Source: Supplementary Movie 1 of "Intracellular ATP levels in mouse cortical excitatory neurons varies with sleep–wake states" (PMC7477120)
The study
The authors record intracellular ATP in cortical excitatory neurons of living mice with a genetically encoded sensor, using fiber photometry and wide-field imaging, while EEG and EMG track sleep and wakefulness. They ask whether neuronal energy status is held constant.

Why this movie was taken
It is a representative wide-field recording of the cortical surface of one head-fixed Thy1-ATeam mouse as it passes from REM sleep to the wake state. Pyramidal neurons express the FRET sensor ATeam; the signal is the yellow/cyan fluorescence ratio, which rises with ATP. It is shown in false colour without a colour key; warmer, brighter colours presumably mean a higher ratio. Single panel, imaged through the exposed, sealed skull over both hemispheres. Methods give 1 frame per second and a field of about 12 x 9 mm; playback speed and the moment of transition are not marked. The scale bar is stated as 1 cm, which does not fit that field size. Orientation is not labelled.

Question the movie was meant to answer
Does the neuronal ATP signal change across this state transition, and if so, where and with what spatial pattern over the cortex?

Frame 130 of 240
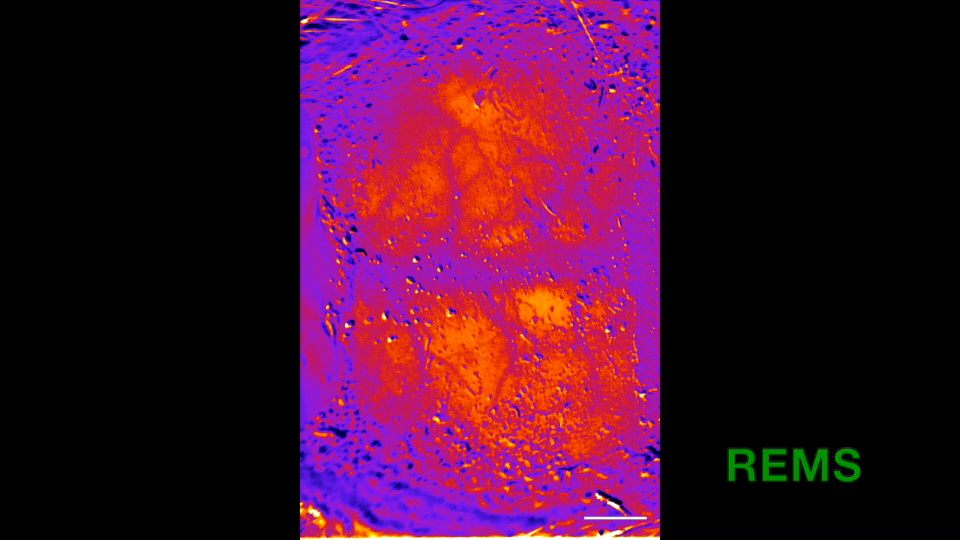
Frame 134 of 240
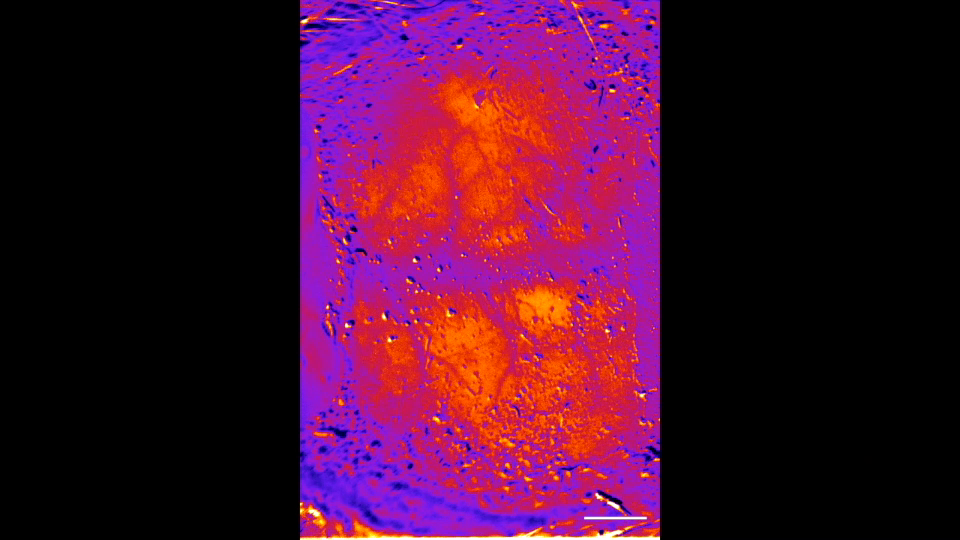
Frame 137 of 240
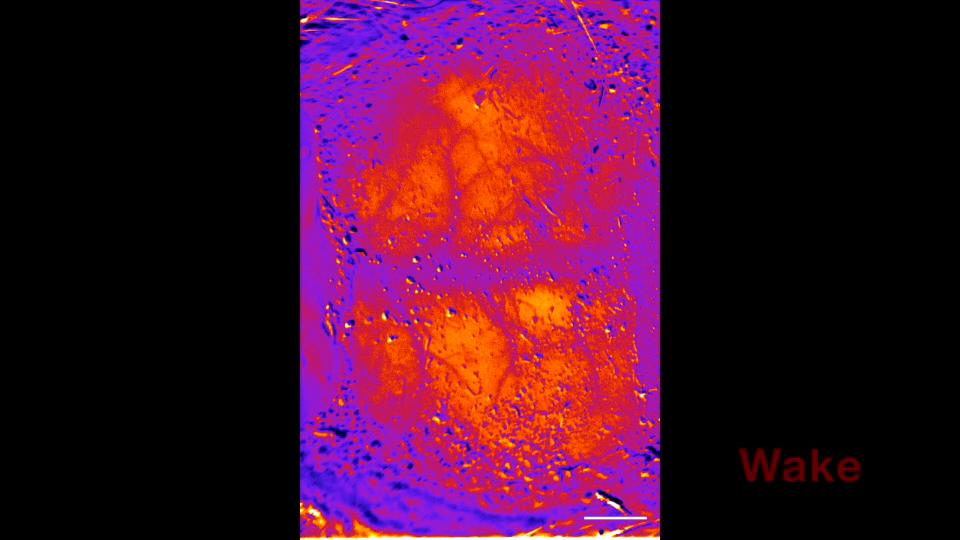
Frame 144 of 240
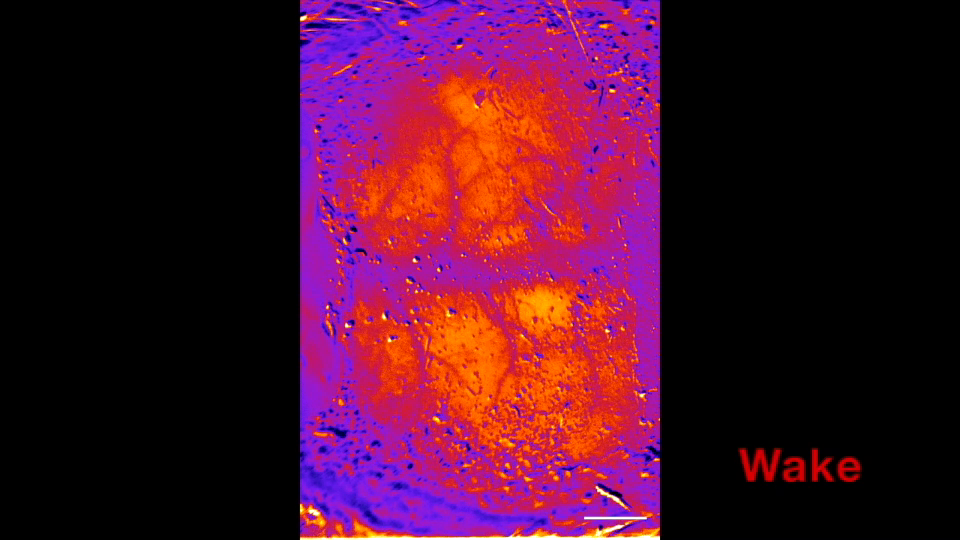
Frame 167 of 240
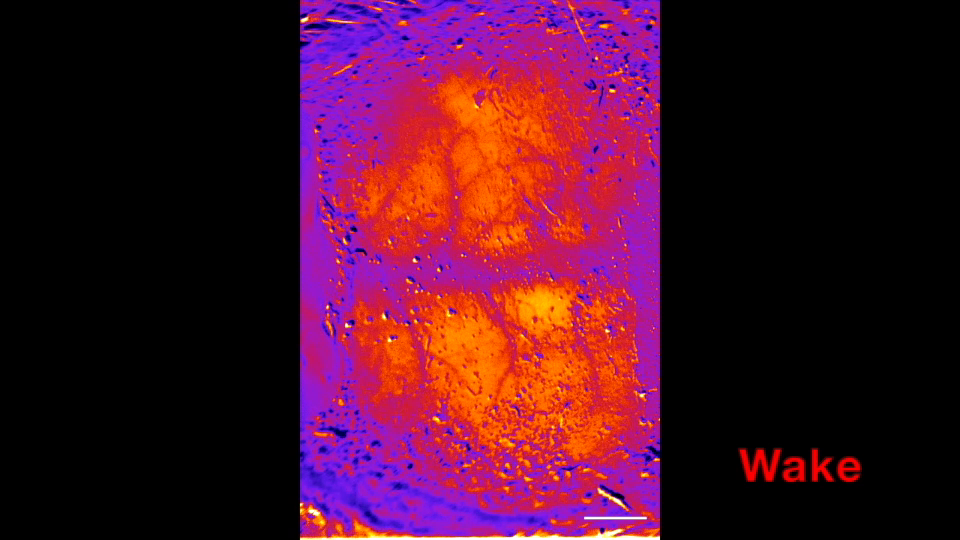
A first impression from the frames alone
Neuronal ATP signal recovers on waking in a graded, bilaterally matched order along the cortex. Seen: the ratio rises first in the central and lateral territories. The patch and the cortex at its end pass the midpoint of their rise about six frames later, in the same order in both hemispheres. Inference: one frame per second would make this lag far too slow for spike propagation. It would suit regions whose pumping load, astrocytic fuel supply or neuromodulator input changes at different times. A regional order in blood leaving the cortex could look the same. The background asks about spatial pattern but does not mention a time order.

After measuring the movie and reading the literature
Rear cortex's ATP signal recovers later after REM
In both REM exits that could be measured (2 of 2, apparently one mouse), the optical ATP signal rose quickly in front, middle and outer cortex and more sluggishly, seconds later, in the rear inner cortex of both hemispheres; whether this is ATP itself or a blood or pH effect is untested.

What cannot be tested comes first: these files carry no blood, pH, control-sensor, EEG or EMG signal, and both REM exits appear to come from one mouse. The cause, and whether other mice do this, are therefore open.

What is seen is a regional order. As the mouse leaves REM sleep, front, middle and lateral cortex begin to rise at frames 135-136; rear and posteromedial cortex begin at 138-139. The posteromedial lag at mid-rise is 5.9 frames in Movie 1 and 2.9 in Movie 2; simulations with no lag reached 1.3 and 0.7, the second from a short REM stretch. The order holds in both hemispheres in 2 of 2 exits. Delay maps from the two exits agree (r = 0.73, or 0.63 with a later baseline; displaced maps rarely exceed 0.35), and still agree after smooth position trends are removed (0.38; null maximum 0.29). Movie 3 has no REM exit. The bright patch itself is only 1-3 frames late at mid-rise in Movie 1 and catches up, so "six frames" describes the rear cortex in one event.

This is not a wave. In all four hemisphere-exits, the rear trace is better matched by the front trace smoothed over 3-5 s than by a shifted copy. Rear cortex responds sluggishly, with roughly half-size brief fluctuations that mostly peak at zero lag. Evidence against a tidy picture: in one early Movie 2 segment the left rear leads by a frame, brief wake spikes have a different map, one common mode holds 99% of the variance, and delay does not follow rise size.

Biologically, the sluggish territory is where REM-dominant calcium activity (PMC9653484) and the deepest REM ATP fall (PMC13408869) have been reported, so slow release from REM there is sensible but inferred. Blood is a serious rival: REM hyperaemia begins in retrosplenial cortex and collapses on waking (PMC7758068), and the yellow/cyan ratio is sensitive to pH. Vessel contrast did not decide between them.

The source paper calls the transition synchronous, fair for so dominant a common change. Its Fig. 4e nevertheless plots a sharp early peak in front and middle and a smoother rear climb, undescribed; Supplementary Fig. 6 shows only whole-cortex means. What remains new is a measured rear-slow order at REM exit. Repeating the map across mice with haemoglobin imaging and a non-binding sensor would decide its meaning.

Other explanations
1. Blood or pH in the ratio, not ATP, sets the order (about 45%). For: REM blood volume is high and reverses within seconds on waking (PMC7758068); at REM entry it rises first in retrosplenial cortex (PMC13408869); that paper says pH alters the Y/C ratio. Against: the same paper says blood volume returns promptly, and no posterior-late clearing was found in print. Vessel contrast rose (33.7 to 36.8) roughly in proportion to the signal and does not discriminate. Untested directly.
2. Slower metabolic recovery where the REM ATP deficit is largest (about 40%). For: corrected ATP falls most in retrosplenial cortex and V1 (PMC13408869). Against: delay here does not track rise size; that paper calls recovery immediate.
3. Neuromodulator or fuel supply arriving front to back (about 10%). For: human awakenings run front to back (PMC12459234). Against: smoothing fits better than a shift and within-state fluctuations mostly peak at zero lag.
4. Motion, lookup, compression or noise (<5%); motion of the brain itself was not measurable.

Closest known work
Nearest: PMC13408869 (passages read): wide-field blood volume, astrocytic pyruvate and neuronal ATP in sleeping mice. Same: anterior versus medial-occipital territories; retrosplenial cortex leads the REM blood-volume rise by about 15 s; ATP falls most in retrosplenial/V1 and recovers on waking. Differs: timing mapped for blood volume at REM entry; ATP recovery called immediate. Left as new: a rear-slow order of the ATP-sensor ratio at REM exit (2 exits, one mouse); no such map in the passages read.
PMC7477120 (source, read): plots the traces, calls them synchronous.
PMC9653484 (passages read): occipital/retrosplenial calcium dominates REM, motor cortex suppressed; no exit timing map seen.
PMC12459234 (passages read): human EEG awakenings run anterior to posterior; electrical, not metabolic.
PMC7758068 (passages read): blood volume falls within seconds at REM-to-wake, somatosensory windows only.
PMC9705305 (passages read): rat REM hyperaemia strong in retrosplenial, cingulate and visual areas.
PMC9881222 (passages read): serotonin contributes to neuronal ATP rise on waking from REM; photometry.

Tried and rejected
Standard Fire lookup (median colour error about 23) replaced by a data-fitted curve, cross-checked on raw channels. Pure delayed copy/travelling wave: loses to smoothing in 4 of 4 fits. A separate fast-plus-slow mixture, my first reading: needed in Movie 2, not in Movie 1. Delay as by-product of amplitude: r = 0.02-0.07. Falling REM baseline: 40% lag drops 6 to 5 in Movie 1 and 2 to 1 in Movie 2, map agreement 0.73 to 0.63. Vessel contrast as blood readout: not diagnostic. Movie 3 REM entry: patchy, hemisphere-unequal, rear window poor.

